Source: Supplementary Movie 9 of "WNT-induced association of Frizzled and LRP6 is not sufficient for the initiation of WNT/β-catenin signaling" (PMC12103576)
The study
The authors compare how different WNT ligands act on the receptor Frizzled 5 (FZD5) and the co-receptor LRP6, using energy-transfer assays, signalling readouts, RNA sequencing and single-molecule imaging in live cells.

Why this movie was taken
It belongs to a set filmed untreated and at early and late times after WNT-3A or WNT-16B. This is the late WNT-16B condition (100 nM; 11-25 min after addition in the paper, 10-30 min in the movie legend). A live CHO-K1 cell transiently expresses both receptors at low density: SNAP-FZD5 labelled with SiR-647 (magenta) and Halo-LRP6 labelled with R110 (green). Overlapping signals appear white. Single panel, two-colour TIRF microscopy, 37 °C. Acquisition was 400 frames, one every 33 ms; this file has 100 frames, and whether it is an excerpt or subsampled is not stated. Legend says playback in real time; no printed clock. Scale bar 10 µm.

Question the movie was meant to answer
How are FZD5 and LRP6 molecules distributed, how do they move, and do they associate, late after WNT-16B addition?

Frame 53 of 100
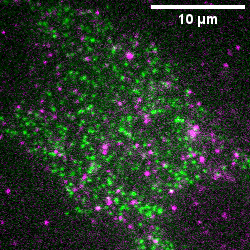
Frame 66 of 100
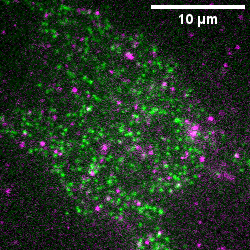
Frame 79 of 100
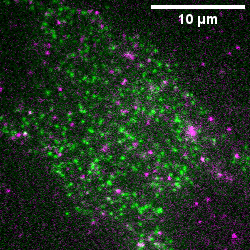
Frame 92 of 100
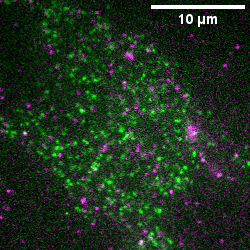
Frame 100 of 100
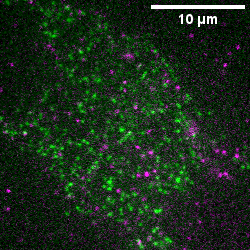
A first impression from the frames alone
A short LRP6-labelled line grows, re-forms and reorients about a fixed LRP6 spot. Seen in frames: a line of about 1 µm extends from a fixed LRP6 spot around frames 51-53, is sharp in frames 79-85, and by frames 92-100 lies nearly across its earlier course; FZD5 is weak and intermittent on it. Established knowledge: recycling and secretory tubules move on this time scale, whereas a single diffusing receptor does not draw a line. Inference: LRP6 may be in a tubular carrier pivoting at or near a docking site. An LRP6-dominated tubule would suggest that LRP6 traffics separately from FZD5 under WNT-16B.

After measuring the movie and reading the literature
Line of receptor spots, probably chance alignment
A short line of the Wnt co-receptor LRP6 appears beside a fixed spot in one cell and is later replaced by a line in another direction that misses the spot, but most frames fit separate spots better than a line and a simulation of randomly moving spots at a slightly higher density gives as many such sites, so a membrane tubule is not shown.

The decisive tests came out against the tubule, or cannot be run. Of 25 single frames, 15 fit separate spots better, 6 a line and 4 neither. Randomly diffusing simulated spots gave as many two-direction line sites as the real cell, 4 and 4, at a slightly higher density, although none at a slightly lower one. There is no membrane marker.

LRP6 is a Wnt co-receptor. In this late WNT-16B movie the first reader saw a short LRP6 line grow from a fixed spot, re-form and swing about it, and proposed a tubular carrier that moves LRP6 apart from FZD5. What is seen, at one site in one cell, is this. The spot stays put, with 0.35 px SD. A line runs down-right of it in frames 48-53 and 78-86; between these there are separate spots. In frames 91-100 another line runs at 120-135 degrees. It passes 0.8-0.9 um from the fixed spot, and both limbs coexist in frames 91-96. So two directions are real, but a pivot about the spot is not. Drift and frame averaging are excluded.

Simulated uniform lines would have been recognised: they scored +37 to +52, and the best real frame scored 29.2. Six spots on a line would not be separated from a line, so a sparsely filled tubule remains possible. Evidence for it is indirect. Cells were imaged 3 h after transfection, LRP6 is retained in the ER while it folds, and ER tubules are about 1 um long. Strong line detections are also more frequent in the real cell than in simulations, 4.16 against 0-1.0 per frame, but the simulations have no clusters.

FZD5 contrast on the line is at the 80th to 96th percentile of random placements. It is weak but not absent, so separate traffic of LRP6 is untested.

Two-direction sites also occur in early WNT-16B (3) and late WNT-3A (1), not in the untreated or beta2AR cell (0 and 0). With one cell each and different spot density this says nothing about the ligand. Single short lines are seen in all four.

The paper tracks points and does not describe lines in the text, figures or supplements checked. I conclude that chance alignment is the most likely reading, about 55%, with a sparse ER or secretory tubule next at about 33%. The observation is partly confirmed and its interpretation is not supported.

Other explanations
1. Sparsely filled intracellular tubule, most simply peripheral ER or early secretory membrane, about 33%. For: branched shape in frames 91-96; cells imaged 3 h after transfection; LRP6 held in the ER during folding; mean ER tubule lengths 0.94-1.15 um; a simulated row of six spots on a line scored -8 to +17, so a tubule holding few molecules cannot be excluded. Against: simulated uniform lines scored +37 to +52 and no one of 25 real frames reached that (maximum 29.2), so a uniformly filled tubule is disfavoured; no membrane marker; a change of about 90 deg in about 5 frames is fast at 33 ms per frame; tubule lengths were reported as fairly constant over 10 s. Dye permeability is not stated in the paper.
2. Recycling or secretory tubule pivoting at the fixed spot (first reader), about 7%. Against: line B lies 0.8-0.9 um away. Separate LRP6 traffic is untested; FZD5 is weak at the line but not shown to be absent.
3. Plasma-membrane fold or endocytic tubule, about 5%; no specific evidence.
Drift, frame averaging and colour bleed-through were checked and not found.

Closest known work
PMC12103576 (opened): source paper, nearest known result; same movie, LRP6 as confined or diffusing points, no lines. PMC8355327 (opened, passages): ER tubules about 1 um long with moving junctions; no LRP6. PMC5102578 (opened, passages): LRP6 retained in the ER while folding; biochemistry, no tubule movies. PMC13618287 (opened, passages): permeable and impermeable tag dyes label different receptor pools; no Wnt receptors. PMC8113518 and PMC5537229 (abstracts only): tubular recycling endosomes and endocytic tubules with other cargo. What is left as new: nothing established. Seven limited searches found no live LRP6-labelled tubules.

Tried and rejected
The first BIC comparison was unfair to the line model, which was allowed too few extra spots; replaced by matched fits. A longer script returned nothing. Persistent-line counts (8 late WNT-16B, 6 early WNT-16B, 6 late WNT-3A, 1 untreated, 0 beta2AR) were not read as treatment effects: density and brightness differ, one cell each, and many sites are blobs or clusters. Smooth pivoting rejected. My earlier preference for an ER tubule was lowered after a check. Tests that the tubule claim needs and that cannot be run here: a membrane or ER marker, cell-impermeant dye, microtubule drug, and the raw 400 frames.

